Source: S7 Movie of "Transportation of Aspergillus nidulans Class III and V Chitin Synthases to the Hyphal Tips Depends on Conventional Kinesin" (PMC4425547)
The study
The authors film GFP-tagged chitin synthases, membrane enzymes that make cell-wall chitin, in living hyphae of the filamentous fungus A. nidulans. They compare wild type with strains lacking one of two kinesins, microtubule motors: KinA (kinesin-1) or UncA (kinesin-3).

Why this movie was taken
It is the kinA-deletion (ΔkinA) case for CsmA, a class V chitin synthase with a myosin motor-like domain; companion movies show wild type, ΔuncA and another chitin synthase, ChsB. The only marker is GFP fused to the N-terminus of CsmA, expressed from the alcA promoter in glycerol medium. Single panel, fluorescence microscopy with a 63x oil objective; the grey scale appears inverted, so darker means more GFP (our reading of the frames, not stated in the paper). Frames are about 500 ms apart for about 60 s (120 frames), with the clock at lower left. Scale bar 5 µm.

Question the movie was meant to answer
In a hypha without KinA, where is GFP-CsmA found, and do GFP-CsmA spots move, in which directions and how often?

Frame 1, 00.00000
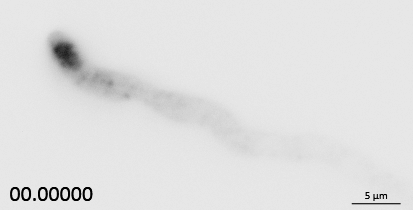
A growing *Aspergillus* hypha extends only at its apex, where secretory vesicles deliver membrane and wall-building enzymes. CsmA is one such enzyme, a chitin synthase whose myosin motor-like domain is known from other work to bind actin, which is concentrated near the tip. In filamentous fungi generally, kinesins carry cargo over longer distances along microtubules, dynein carries it back, and actin handles the last stretch to the apical membrane. This hypha lacks KinA (kinesin-1), so the movie asks whether CsmA still gathers at the tip and whether its carriers still travel. Losing KinA could also impair return traffic, because kinesin-1 helps bring dynein to microtubule plus ends in this fungus.

At the start, GFP-CsmA is strongly polarized despite the missing motor. Most of it fills a dense, mottled mass about 3 µm long in the apical region, but the mass sits roughly a micrometre behind the extreme apex, which is only weakly labelled. That suggests much of the enzyme is on crowded internal membranes, probably vesicles, rather than in the apical plasma membrane. Behind it, a few discrete spots lie within about 10 µm of the tip, and the older hypha holds only faint, diffuse signal. One frame cannot show whether any spot moves.

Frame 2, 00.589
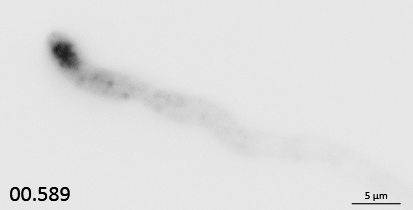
The two clearest GFP-CsmA carriers behind the tip are not being hauled along a track in this half second. One stays in place, and the other, about 2 µm farther from the apex, shifts tipward by only about 0.1 µm, too little to tell from jitter. In other fungal hyphae, motor-driven cargo often runs at 1-3 µm/s, which would have carried a spot roughly 0.6-1.8 µm in this time. These two are therefore probably paused, tethered, or part of a slow compartment such as a Golgi cisterna or endosome. Such a short interval cannot show that KinA loss causes this, since carriers may also pause in wild type.

The apical pool persists, with the extreme apex still weakly labelled. Its internal mottling looks slightly different, which would fit vesicles jostling within a crowded store, but the change is too small to show delivery or exit.

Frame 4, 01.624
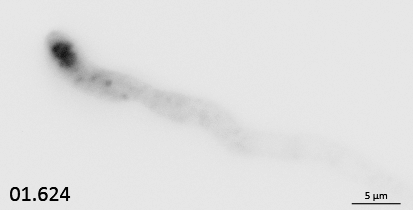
The GFP-CsmA carriers behind the apical pool still make no directed run across this second. The two clearest spots and two fainter ones nearer the tip keep nearly the same spacing. All shift tipward by only about 0.1-0.2 µm, and the hyphal tip itself moves by a similar amount, so most of this is probably the whole hypha shifting slightly. Growth is an unlikely cause, because it adds wall at the apex rather than carrying older cytoplasm and cell outline forward within a second. Continued pausing favours tethered carriers or a slow endomembrane compartment, though fast or dim carriers could be missed at this frame interval.

The apical mass stays the same size and a similar distance behind the weakly labelled apex. Without KinA the hypha can therefore hold a concentrated CsmA pool here, but stable brightness cannot distinguish a static store from one in which arrival and exit balance.

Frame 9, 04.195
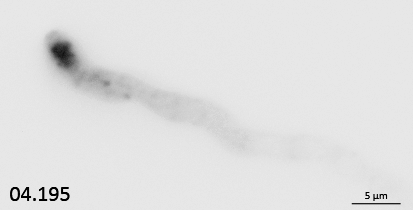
The two clearest GFP-CsmA carriers now move independently, but only slowly. The one nearer the tip drifts forward by about 0.2 µm, while the rear one holds its place for roughly two seconds and then slips about 0.3 µm away from the apex. Their spacing widens from about 2.1 to 2.5 µm, so a shift of the whole hypha cannot explain this. The motion still looks more like confined diffusion, cytoplasmic jostling or tugging on a tethered compartment than a sustained motor run. The rear carrier's late step could be the start of retrograde movement, which only further displacement would show. The fainter spots near the apical pool blur and partly reappear, probably through small focus changes, so they give no evidence of transport.

The apical pool keeps its position behind the weakly labelled apex, and no resolved carrier enters or leaves it. Over these few seconds, keeping CsmA polarized without KinA does not depend on any visible long-range delivery, though unresolved vesicles could still feed the pool.

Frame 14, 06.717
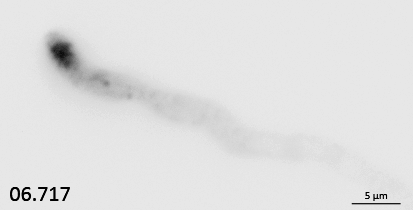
The rear GFP-CsmA carrier continues to creep away from the apex but does not break into a run. It slips back by about another 0.25 µm, mostly between about 4.7 and 5.7 s, then holds still for the last second. The front carrier stays put to within about 0.1 µm, so the gap between them widens from about 2.5 to 2.7 µm and the rear one must be moving on its own. Its earlier step therefore had a follow-up in the same direction, but at only about 0.2-0.3 µm/s and ending in a stop. Brief, interrupted dynein pulling on a tethered compartment could do this, as could cytoplasmic drift; two small steps cannot separate them.

The apical pool again keeps its size and its place behind the weakly labelled apex, with no resolved carrier entering or leaving. Nearly seven seconds in, the sampled carriers have made no micrometre-scale run, but without the wild type this cannot be blamed on KinA loss.

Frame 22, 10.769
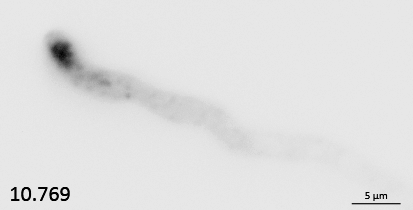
The rear GFP-CsmA carrier does not continue its retrograde creep. Over four seconds it returns tipward by only about 0.1 µm, while the hypha itself holds still, so this small reversal is the carrier's own. The earlier backward steps now look less like the start of dynein transport and more like wandering of a tethered or confined compartment, although a brief dynein pull remains possible.

The front carrier stretches along the hyphal axis from about 8 s, growing from a compact spot to a streak about 1 µm long, and its centre shifts roughly 0.3 µm tipward as it does so. A second carrier may have come to lie beside it, or a Golgi cisterna or endosome may be turning or being drawn out into a tubule; these are too close together to resolve. Nothing separates from the streak and travels away.

The apical pool persists behind the weakly labelled apex, but by about 10 s a small knob of GFP-CsmA stands out on its rear edge. A compartment may be edging out of the pool, or one lying against it may have come into focus. After nearly 11 s, no sampled carrier has made a sustained run.

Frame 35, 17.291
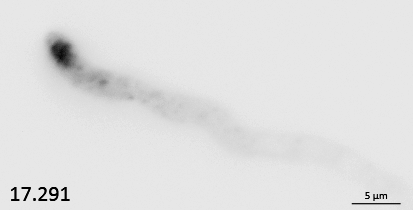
The rear GFP-CsmA carrier makes its largest excursion so far, then stalls and drifts back. It moves about 0.7 µm away from the apex in the first 2.5 seconds, roughly 0.3 µm/s, and recovers about half of that tipward by the end. The apical pool barely shifts, so the carrier moves within the cytoplasm. This revives brief, interrupted dynein pulling as an explanation, which the last note had played down. Still, the slow speed and gradual return fit equally well a compartment on an elastic tether or carried by cytoplasmic drift.

The front carrier stays near its place while its streak shortens by about 13 s, lengthens again near 16 s and is compact once more at the end. This fits a compartment turning, or neighbours overlapping, better than a tubule being pulled out, since no fragment is seen to leave.

The knob on the rear edge of the apical pool becomes a distinct small spot just behind it by about 14-15 s, moving by no more than about 0.1 µm. It looks more like a compartment resting against the pool than a carrier leaving it under power. CsmA stays concentrated near the tip without KinA, and no sustained micrometre-scale run appears by 17 s.

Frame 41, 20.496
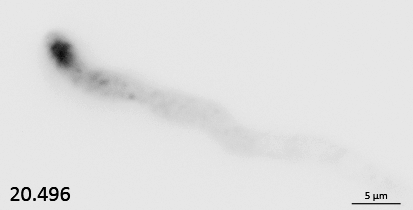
The GFP-CsmA carriers have settled again. The rear carrier, which made the largest excursion in the last interval, now holds its place to within about 0.1 µm for three seconds. Its tipward recovery therefore stopped without becoming an anterograde run. A pause this long after a slow back-and-forth fits a compartment that is tethered or only intermittently engaged with a motor or track, but it does not identify the tether or show that KinA loss causes the stalling.

The front carrier also stays put. The fainter spot roughly 1 µm tipward of it, present beside it since the start, can be told apart again by about 19-20 s. That makes overlapping neighbours a likelier source of the earlier streak than one compartment being drawn into a tubule.

The spot at the rear edge of the apical pool edges back by about 0.2 µm and now stands clear of it. At such a creep it is not a motor run, but it may be a compartment slowly separating from the pool. The pool itself is unchanged behind the weakly labelled apex, and at 20 s its persistence still comes with no resolved long-range delivery.

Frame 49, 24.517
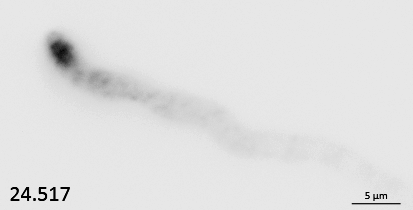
The rear GFP-CsmA carrier begins to creep away from the apex again. It slips about 0.1 µm between roughly 21 and 22 s and then keeps inching the same way, for a total of about 0.2 µm in four seconds, while the apical pool stays still. Unlike its largest excursion, this drift is not followed by a tipward return. At about 0.05 µm/s it is far slower than a dynein run; weak or opposed motor pulling, or a loosely tethered compartment settling in moving cytoplasm, would look the same.

The front carrier remains in place but becomes harder to tell from several neighbouring spots. This supports a cluster of slow compartments here, although a slight focus change probably alters which ones are visible, so the loss of contrast does not show fusion or departure.

The spot that came clear of the pool's rear edge shifts slowly across the hypha, with little progress along it. The pool keeps its size and position, with no resolved delivery. At 24.5 s, CsmA polarity still holds without KinA, while the trackable carriers make only short or very slow movements.

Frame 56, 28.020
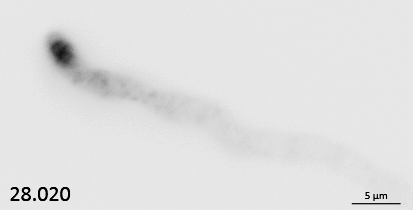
The GFP-CsmA compartments behind the tip remain a cluster of nearly stationary membranes, and none starts a run. The front carrier stays in place for the whole 3.5 s, standing out as a compact spot from about 25.0 to 26.5 s and then blending back into its neighbours. The rear carrier keeps inching away from the apex, by about 0.15 µm, at the same slow rate as before, roughly 0.05 µm/s. Its drift has therefore kept one direction for seven seconds, which random jostling alone makes less likely, though a slow local flow would suffice.

By 28.0 s a spot about 1 µm to the side of the front carrier, near the hyphal flank, becomes more distinct. No approach along the hypha precedes it, so it probably came into focus or shifted locally across the cytoplasm; arrival by fast transport between frames cannot be excluded. Slow Golgi cisternae or endosomes would fit such a cluster, but no marker identifies them.

The apical pool keeps its place behind the weakly labelled apex. Polarity without KinA thus persists to 28 s, with no resolved carrier running to or from the pool.

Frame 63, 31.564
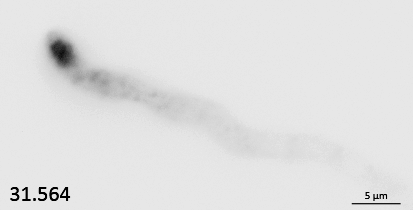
The GFP-CsmA compartments behind the apical pool stay confined, and no resolved carrier makes a directed run in these 3.5 s. The rear carrier inches a further 0.15 µm or so away from the apex by about 29 s and then holds. The front carrier stands out most clearly near 28.5 s, then fades into its neighbours by 31.6 s without appreciable displacement. The spot near the hyphal flank also loses contrast and becomes only intermittently visible, with no track leading away from it. That weakens the idea that it arrived by fast transport at 28 s. Small vertical movements of membranes through the focal plane probably account for both changes, although slow remodelling of a Golgi or endosome-like compartment would look similar.

The spot that had detached from the pool's rear edge reaches a compartment across the hypha and can no longer be told apart from it. It has moved back only about half a micrometre since it first stood out, a creep rather than an export run.

The apical pool keeps its size and its place behind the weakly labelled apex. Just past halfway through the movie, the hypha still holds CsmA near its tip without KinA. Local retention, perhaps helped by actin binding through the myosin motor-like domain, could maintain this pool, but so could a balanced traffic of vesicles too dim or fast to resolve.

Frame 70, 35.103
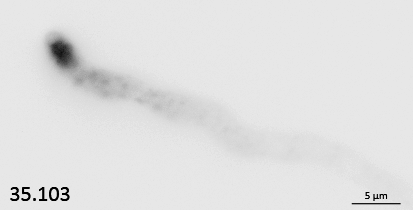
The rear GFP-CsmA carrier speeds up its retreat from the tip. After holding near 12 µm behind the apex until about 33 s, it moves back by some 0.3 µm in the last two seconds, roughly 0.15 µm/s, while the outline of the hypha and the apical pool stay still. It has dimmed, but an unbroken path links it to the carrier followed since the start. Weak or intermittent dynein pulling could do this, as could a local cytoplasmic drift.

The other compartments behind the pool remain a slow, confined cluster. The spot near the hyphal flank, faint at 31.6 s, is distinct again by about 34-35 s in nearly the same place. Its return without an approach track supports a resident membrane moving slightly through the focal plane, rather than successive carriers arriving. Farther back, small faint puncta vary in contrast from frame to frame and are too dim and too similar to link reliably, so short or fast transport there cannot be ruled out.

The apical pool keeps its size and its place behind the weakly labelled apex, so without KinA CsmA stays concentrated near the tip at 35 s.

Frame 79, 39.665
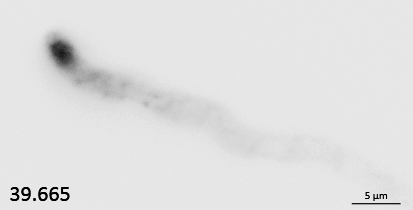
The rear GFP-CsmA carrier, now about 12 to 13 µm behind the apex, makes its longest one-way retreat so far. It moves some 0.75 µm away from the tip in 4.5 s, mostly by 37.6 s, and brightens as it goes, while the apical pool and hyphal outline hardly move. That averages about 0.17 µm/s, three times its rate before 33 s but still well below the 1-3 µm/s of typical motor-driven cargo. Weak or interrupted dynein pulling could do this, but so could cytoplasmic drift carrying a slow endosome or Golgi element. A punctum on the opposite side of the hypha, a micrometre or less farther back, shifts by only about 0.1 µm, which speaks against bulk flow of the whole cytoplasm.

The compartments nearer the apical pool mostly keep their places, and the pool itself persists without resolved arrivals or departures. CsmA thus remains polarized without KinA while one membrane behind it travels slowly the other way.

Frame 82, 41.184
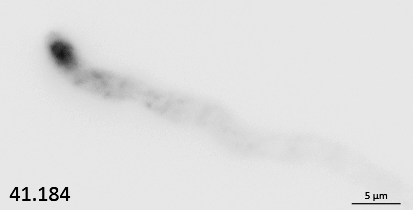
The rear GFP-CsmA carrier, about 13 µm behind the apex, continues its retreat without a pause. It moves roughly 0.3 µm away from the tip in 1.5 s, in even increments, while the apical pool barely shifts. At about 0.2 µm/s this matches its rate over the previous interval. A smooth, slow glide fits a large compartment pulled weakly or against a drag, or one carried by a local cytoplasmic current; it gives no sign of separate stop-start steps, and it is not a fast run.

Nearer the tip, one compartment just behind the apical pool becomes more distinct from 40.7 s, and the spot by the hyphal flank sharpens by 41.2 s. Neither has an approach track, so small focus shifts or local membrane rearrangement probably explain them. The apical pool persists without KinA, with no resolved arrival or departure.

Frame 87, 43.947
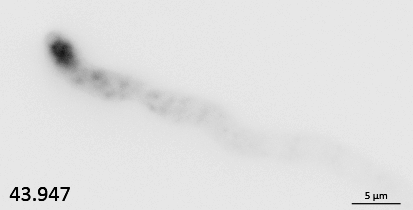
The rear GFP-CsmA carrier creeps away from the tip by another 0.4 µm, until about 43.4 s, and then holds, while the apical pool barely shifts. Its retreat now adds up to about 3 µm since the start, more than half of it in the ten seconds after 33 s at about 0.2 µm/s. That persistence in one direction fits slow or intermittent dynein pulling better than aimless wandering, although the earlier excursion did partly reverse. Slow, local cytoplasmic drift remains possible, but the compartments nearer the tip and a punctum directly across the hypha do not share the motion to the same extent.

Those compartments keep their places; the one just behind the apical pool stays distinct without moving far. The pool itself persists with no resolved arrival or departure, so the largest visible movement in this KinA-less hypha is slow, retrograde and confined to one membrane.

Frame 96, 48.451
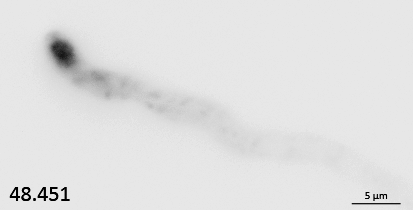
The rear GFP-CsmA carrier ends its retreat and reverses slightly. Between about 44.5 and 45 s it slips roughly 0.2 µm back toward the tip, then stays within 0.1 µm of its place to 48.5 s. A punctum about 1.2 µm farther back on the same flank also settles slightly tipward, by about 0.15 µm. The stop would fit a membrane that has let go of dynein, one at the limit of a tether, or a local drift that has died away.

Nearer the tip, the compartment by the hyphal flank is distinct through most of the interval and barely moves. That long hold in one place strengthens the view of it as a resident membrane, perhaps Golgi or endosome. Neighbouring compartments broaden and fade without leaving a track, probably as they shift through focus.

The apical pool remains behind the weakly labelled apex, with no resolved arrival or departure. At 48 s, this KinA-less hypha still keeps CsmA polarized while its trackable membranes mostly stay still.

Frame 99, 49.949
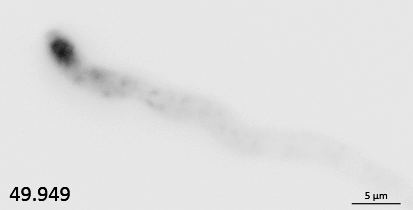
The GFP-CsmA membranes behind the apical pool stay parked for another 1.5 s. The rear carrier, about 13 µm behind the apex, keeps its place relative to the hypha, so about six seconds have now passed without further retreat. Continued holding fits a membrane that has disengaged from dynein or is held by a tether, but it does not choose between them. From about 49.5 s this carrier and its rear neighbour look joined into a short streak; with both still near their places, overlap or a slight focus shift is likelier than fusion or a tubule being drawn out.

The compartment by the hyphal flank also stays within about 0.1 µm while losing some contrast, consistent with a resident membrane. The apical pool is unchanged, with no resolved arrival or departure, so CsmA polarity persists without KinA and without any visible long-range run.

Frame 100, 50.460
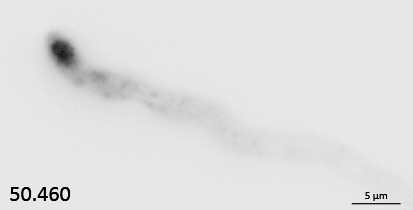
The GFP-CsmA membranes stay parked through this half second, with no independent movement. The apical pool, the compartments behind it and the puncta farther back all shift together by only about 0.1-0.2 µm, mainly across the hypha, so the whole hypha probably moved slightly. The rear carrier takes no new step away from the tip, so about 6.5 s have passed since its retreat ended.

The compartment just behind the pool looks somewhat broader along the hyphal axis, while a neighbour farther back is less compact. Neither sends out a separate spot, so a slight focus change or overlapping membranes is likelier than budding or tubule formation. The pool keeps its size behind the weakly labelled apex. This adds one more short interval in which CsmA stays polarized without KinA and without a resolved run, though it is too brief to say how often runs occur.

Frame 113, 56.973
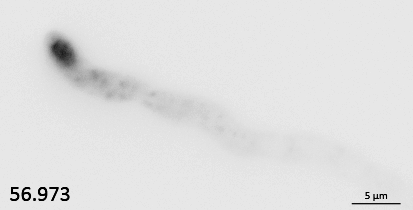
The GFP-CsmA compartments behind the apical pool jostle locally but make no resolved run in these 6.5 s. The one by the hyphal flank, nearly fixed in the last few notes, creeps about 0.2 µm away from the apex, mostly after 53 s, while a neighbour across the hypha shifts a similar distance tipward. Opposite small motions in adjacent membranes argue against bulk cytoplasmic flow here and fit confined wandering or brief, opposing tugs.

By 57 s the broad signal just behind the pool separates into several spots, probably overlapping compartments coming into focus, since no spot travels out of it. The rear carrier stays about 13 µm from the apex, wavering by 0.1-0.2 µm with at most a slight tipward trend, so about 13 s have passed without further retreat. Faint puncta near 18-20 µm stand out at the end, but have no traceable path.

The pool holds its place behind the weakly labelled apex: near the movie's end, CsmA is still polarized without KinA. Dim or fast carriers could still escape detection.

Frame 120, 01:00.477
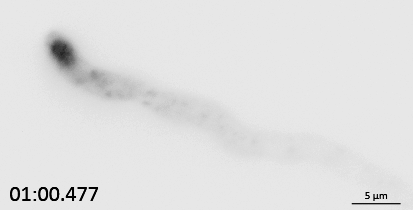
Two GFP-CsmA compartments move in opposite directions in the last seconds, both only briefly. The neighbour across the hypha from the flank spot slips 0.7-0.9 µm away from the tip between about 57.5 and 59.5 s, speeding up to roughly 0.5 µm/s and dimming until it is lost. This is the quickest local movement seen here; it could be a short dynein pull that carries the membrane out of focus, although a compartment simply sinking and drifting would look similar. The rear carrier, about 13 µm behind the apex, shifts some 0.3 µm tipward by about 58.5 s and then holds, so part of its long retreat is undone. The spot by the hyphal flank stays within 0.1-0.2 µm, and fainter puncta farther back come and go without a traceable path.

The apical pool persists just behind the weakly labelled apex, with no resolved arrival or departure. Over this minute, then, the KinA-less hypha keeps CsmA polarized while its trackable membranes make only slow or short movements. KinA is therefore not strictly required for polarity here; another motor, actin-based retention or both probably maintain it. Whether KinA loss reduces transport needs the wild-type comparison, since dim or fast carriers could have gone unseen.

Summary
A fungal hypha builds its wall at the apex, so chitin synthases such as CsmA must be delivered and kept there. In filamentous fungi generally, kinesins and dynein move cargo along microtubules and actin serves the final stretch. Without KinA, this hypha still keeps most GFP-CsmA in a dense pool about 3 µm long, just behind a weakly labelled apex, from 0 to 60 s. Behind it, GFP-CsmA compartments mostly hold in place. One rear carrier can be followed for the whole minute. It makes a backward excursion of about 0.7 µm (11-13 s), half reversed by 17 s, then creeps away from the tip from 21 s, fastest between 33 and 43 s at about 0.2 µm/s. It ends some 3 µm farther back at 43 s and regains about 0.8 µm tipward by 60 s. A small spot detaches from the pool's rear edge and drifts back about half a micrometre (10-30 s), and a compartment in the cluster slips back 0.7-0.9 µm near 58 s. No carrier is resolved running into or out of the pool. Local retention, another motor, or balanced unresolved traffic could maintain the polarity.

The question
The movie answers this partly. Location is clear: GFP-CsmA is concentrated near the tip in every frame shown (0, 10.8, 31.6, 43.9 and 60.5 s), with weaker spots behind it. Some spots do move, mostly away from the tip: the rear carrier by about 3 µm over 43 s, and one cluster compartment at up to 0.5 µm/s for two seconds. Tipward movement is limited to partial returns. I saw no sustained, micrometre-per-second run in either direction. A spot about half as bright as the rear carrier running at 1 µm/s through the older hypha should have been visible; dimmer ones, or ones in the crowded region near the tip, could be missed, so zero is a count of visible runs only. In the companion wild-type movie, by contrast, GFP-CsmA spots do run, for example about 5 µm backward at 1.3 µm/s and nearly 10 µm tipward at 0.9 µm/s, and these remain visible when sampled every 500 ms. The contrast suggests that KinA supports long-range CsmA transport, but it rests on one hypha per strain with different brightness and frame rates. The one ΔuncA hypha also showed no clear long run, so the loss cannot yet be assigned to KinA alone.

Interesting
1. The pool sits roughly a micrometre behind the weakly labelled apex, so much CsmA may be on stored vesicles rather than in the apical membrane. The wild-type companion hypha has no such dense pool. The position is clear, the interpretation moderately likely; alcA-driven expression could also enlarge the store. A membrane dye, native-promoter GFP-CsmA and a vesicle marker would test it.

2. The pool persists without resolved deliveries, which could mean actin-based retention or balanced exchange. Persistence is certain, the mechanism unknown. Myosin-V can support polarized growth in this fungus without microtubule-based transport (PMC3237463), so it is a candidate motor. Photobleaching the pool would measure turnover; actin depolymerization or a mutated myosin motor-like domain would test retention.

3. The rear carrier retreats slowly for over 20 s, stops, and drifts partly back, perhaps through weak dynein engagement, since kinesin-1 is important, though not essential, for dynein accumulation at microtubule plus ends (PMC9802684). The track is continuous, but the cause is unsure, because two puncta near it also settle tipward after 45 s, which suggests some local cytoplasmic drift. Faster imaging with labelled microtubules and endosome or Golgi markers, with and without dynein function, would test this.

